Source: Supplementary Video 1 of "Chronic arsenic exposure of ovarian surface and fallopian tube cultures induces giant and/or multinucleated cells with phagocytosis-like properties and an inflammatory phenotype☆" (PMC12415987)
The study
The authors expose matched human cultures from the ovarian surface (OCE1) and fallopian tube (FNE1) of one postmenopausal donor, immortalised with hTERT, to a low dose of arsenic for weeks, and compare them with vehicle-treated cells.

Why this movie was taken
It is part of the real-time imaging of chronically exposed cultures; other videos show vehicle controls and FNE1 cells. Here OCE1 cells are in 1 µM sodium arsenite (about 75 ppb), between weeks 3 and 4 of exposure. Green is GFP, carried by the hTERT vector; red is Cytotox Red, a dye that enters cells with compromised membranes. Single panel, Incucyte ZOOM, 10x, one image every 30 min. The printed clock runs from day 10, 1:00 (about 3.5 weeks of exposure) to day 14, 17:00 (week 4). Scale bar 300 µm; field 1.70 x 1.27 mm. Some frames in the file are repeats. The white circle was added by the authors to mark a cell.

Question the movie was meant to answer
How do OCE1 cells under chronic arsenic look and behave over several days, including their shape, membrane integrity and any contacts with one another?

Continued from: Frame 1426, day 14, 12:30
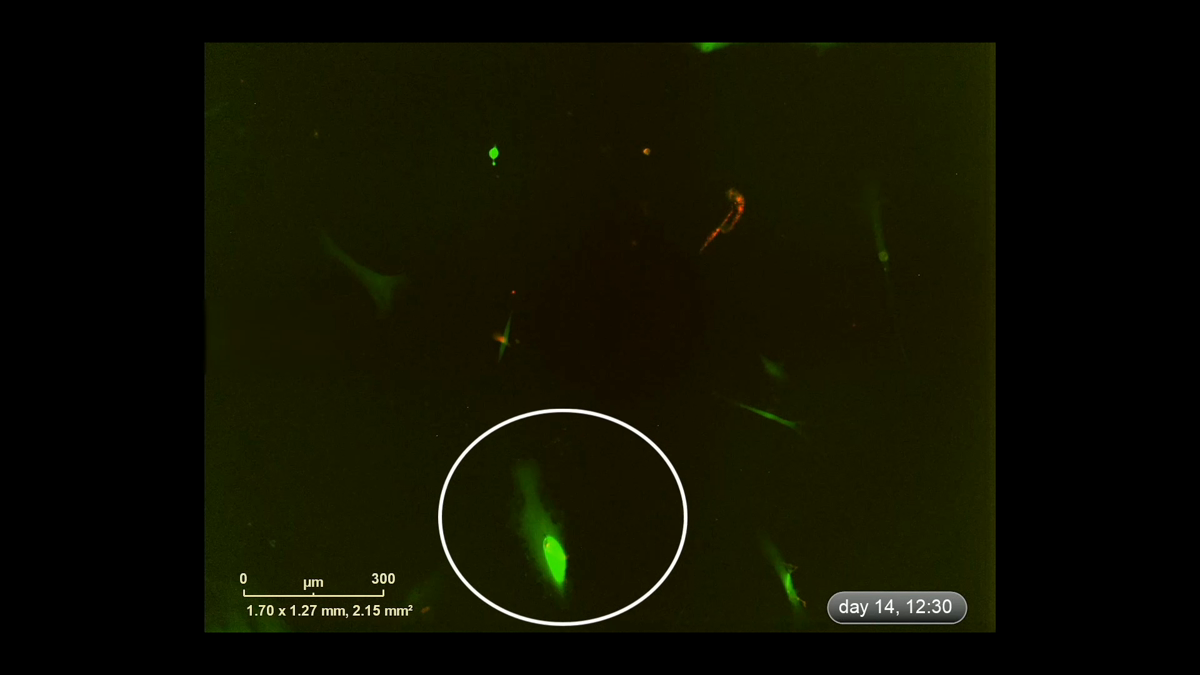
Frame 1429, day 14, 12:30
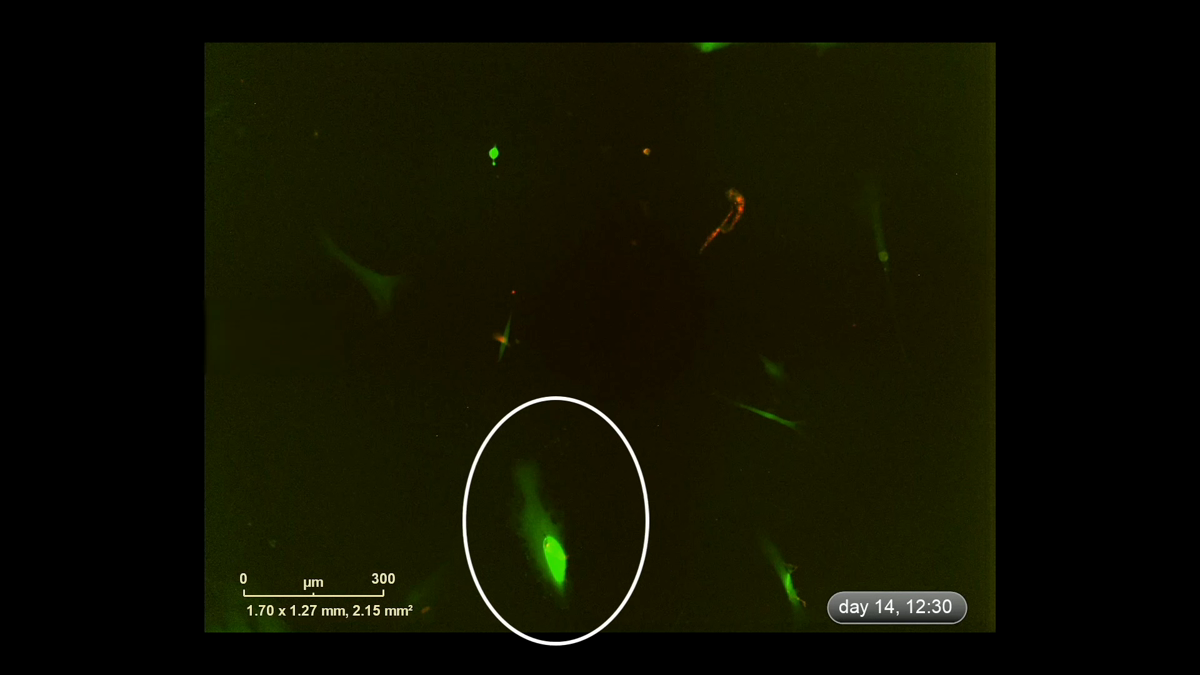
The system has not changed: the clock still reads day 14, 12:30 and every cell keeps its shape and position, so this is a repeated image and says nothing about whether the giant has paused. Only the authors' circle has been redrawn, narrower and taller around the giant.

The held moment does show how far the second meal has gone. One dye-positive fragment sits in a small, dark-rimmed pocket at the rear end of the GFP-filled oval, which fits a phagosome-like vacuole, although a deep surface fold would look similar at this resolution. A second fleck projects from the oval's flank and is probably still on the surface, so uptake looks incomplete. The dye is confined to these spots while the surrounding cytoplasm keeps its GFP, which points to dead cargo rather than failure of the giant's own membrane.

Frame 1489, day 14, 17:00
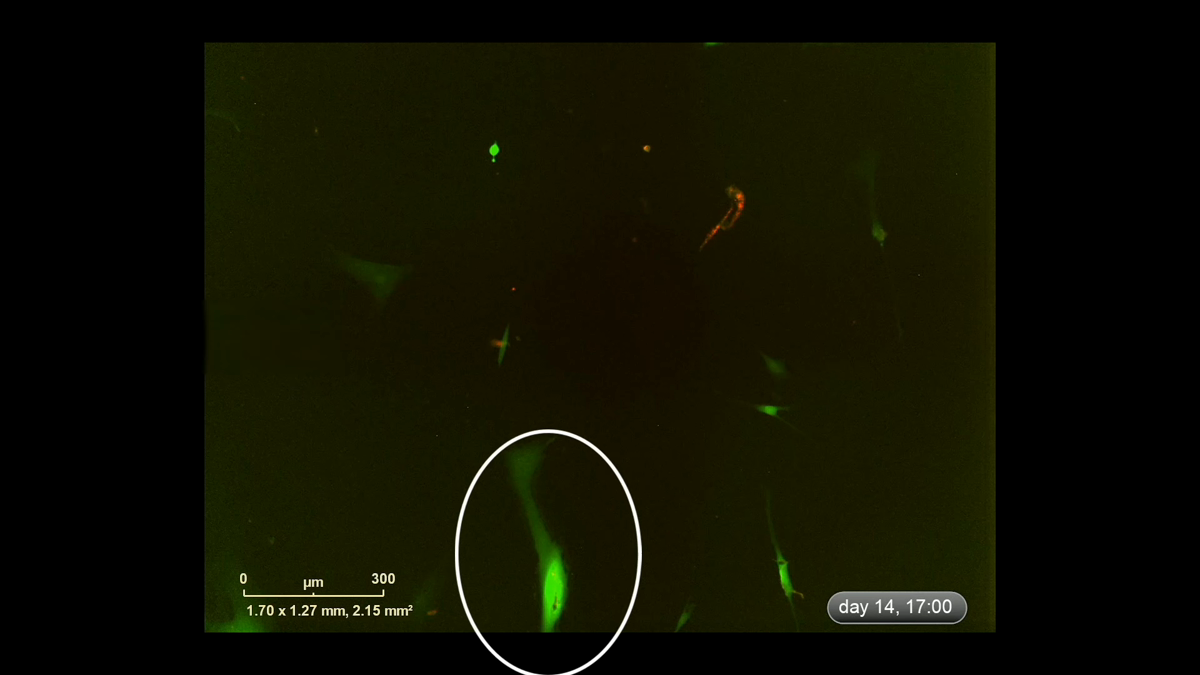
The circled giant moves its second meal into its GFP-rich body while stretching into a two-ended cell. The dye-positive spot at the oval's rear end at 12:30 is followed by specks nearer its middle by 14:00 and in its front half by 15:00. By 17:00 they lie in an irregular GFP-poor cavity about 30 µm long, clear of the edge. This strengthens the reading of phagocytosis-like uptake over surface debris, although one spot near the rear may be separate and digestion is not shown.

The bright body advances about 75 µm beyond fixed debris, while the opposite lamella thins into a stalk with a re-spreading fan, so that end protrudes rather than simply trailing. The cell now exceeds 400 µm and leaves the field, GFP retained.

The thin spindle compacts by 15:00, keeping fine processes, and the debris-bearing cell stays GFP-positive. No division or overt new membrane failure appears; attributing these behaviours to arsenic needs the vehicle movies.

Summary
The ovarian surface cells that survive weeks of arsenite are sparse, GFP-retaining and motile, forming no visible sheet. From day 10 they switch between spindle, branched and broadly spread shapes, probably through cycles of actin protrusion and actomyosin contraction. The circled giant, about 400 µm long, apparently takes in a small debris cluster (day 10, 13:30-18:00) and then a dye-positive dead clump: by day 11, 10:00 the clump lies in a GFP-free cavity, and its dye mostly fades by 14:30. On day 12 the cavity vanishes as the giant contracts into an oval (2:00, then 4:30-12:30); it respreads by 20:30. It overlaps a long dead rod by day 13, 10:30, kinks it by 18:30 and has torn it free by day 14, 1:30. Fragments then appear inside its GFP-rich body (12:30-17:00), probably a further, piecemeal meal. A thin spindle captures a dead ring (day 12, 6:00), parts in two at 20:30 and tows the ring without clear engulfment. One neighbour rounds up and probably lyses on day 11 (5:00-7:00), and a detached GFP-bright sphere drifts through on day 10. No rounded, mitosis-like division is evident.

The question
Largely answered. Survivors are isolated, highly variable and changeable, some very large (day 10, 1:00; day 12, 20:30; day 14, 17:00). Most GFP-bearing cells exclude the dye; it mainly marks remnants already dead, so ongoing membrane failure looks rare, although few cells limit counting. Living cells touch only briefly, with no lasting junction or proven fusion. The striking contacts are with dead material: apparent engulfment (day 11, 6:30-17:00), traction (day 13, 18:30-19:00) and probable piecemeal uptake (day 14, 7:00-17:00).

Vehicle-treated OCE1 cells look very different. At the same exposure time they are small, mostly spindle-shaped and dense: GFP-bearing objects rise from about 165 to 285 per field between days 10 and 13 before replating, and from about 65 to 270 between days 7 and 13 in a second vehicle culture. Here there are about 20, falling to about 9. A second arsenic culture is also sparse, at about 30, with large cells. Neither vehicle culture forms a cobblestone sheet, so that absence alone is not an arsenic effect; low numbers and enlargement go with arsenic in these few fields. Density also differs, so it could contribute to spreading, and these fields do not measure how often vehicle cells engulf debris.

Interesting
1. The giant apparently eats dead material repeatedly and stays motile. Its main cavity lasts about 16 h. Chemotherapy-treated senescent cancer cells also engulf neighbours, with actin around the prey (PMC9632905), and their emptied vacuoles persist for many hours before shrinking (PMC10669708); whether this normal-derived cell uses the same programme is a guess. I am fairly confident of the clump's uptake, less of the others, because deep surface folds could mimic them. Confocal stacks with membrane, LAMP1 and pH-sensitive cargo labels, with and without actin inhibitors, would test it.

2. The giant tears the rod loose before apparent uptake, and its recoil (day 14, 1:00-1:30) suggests stored tension. Pulling may help a cell take apart a meal longer than its own contracted body. Traction is well supported; its role in feeding is a guess. Traction-force imaging with myosin II inhibition would test it.

3. The giant does not divide in over four days, while vehicle cultures expand, and it twice compacts into an oval. It may be senescent, polyploid or attempting mitosis; past fusion is also possible. The spindle that parts in two (day 12, 20:30) may be a division without visible rounding, a cell torn apart, or two aligned cells. Confidence is low. Live DNA labelling, DNA content, p21, SA-β-gal and mixed two-colour cultures would separate these, compared with vehicle.

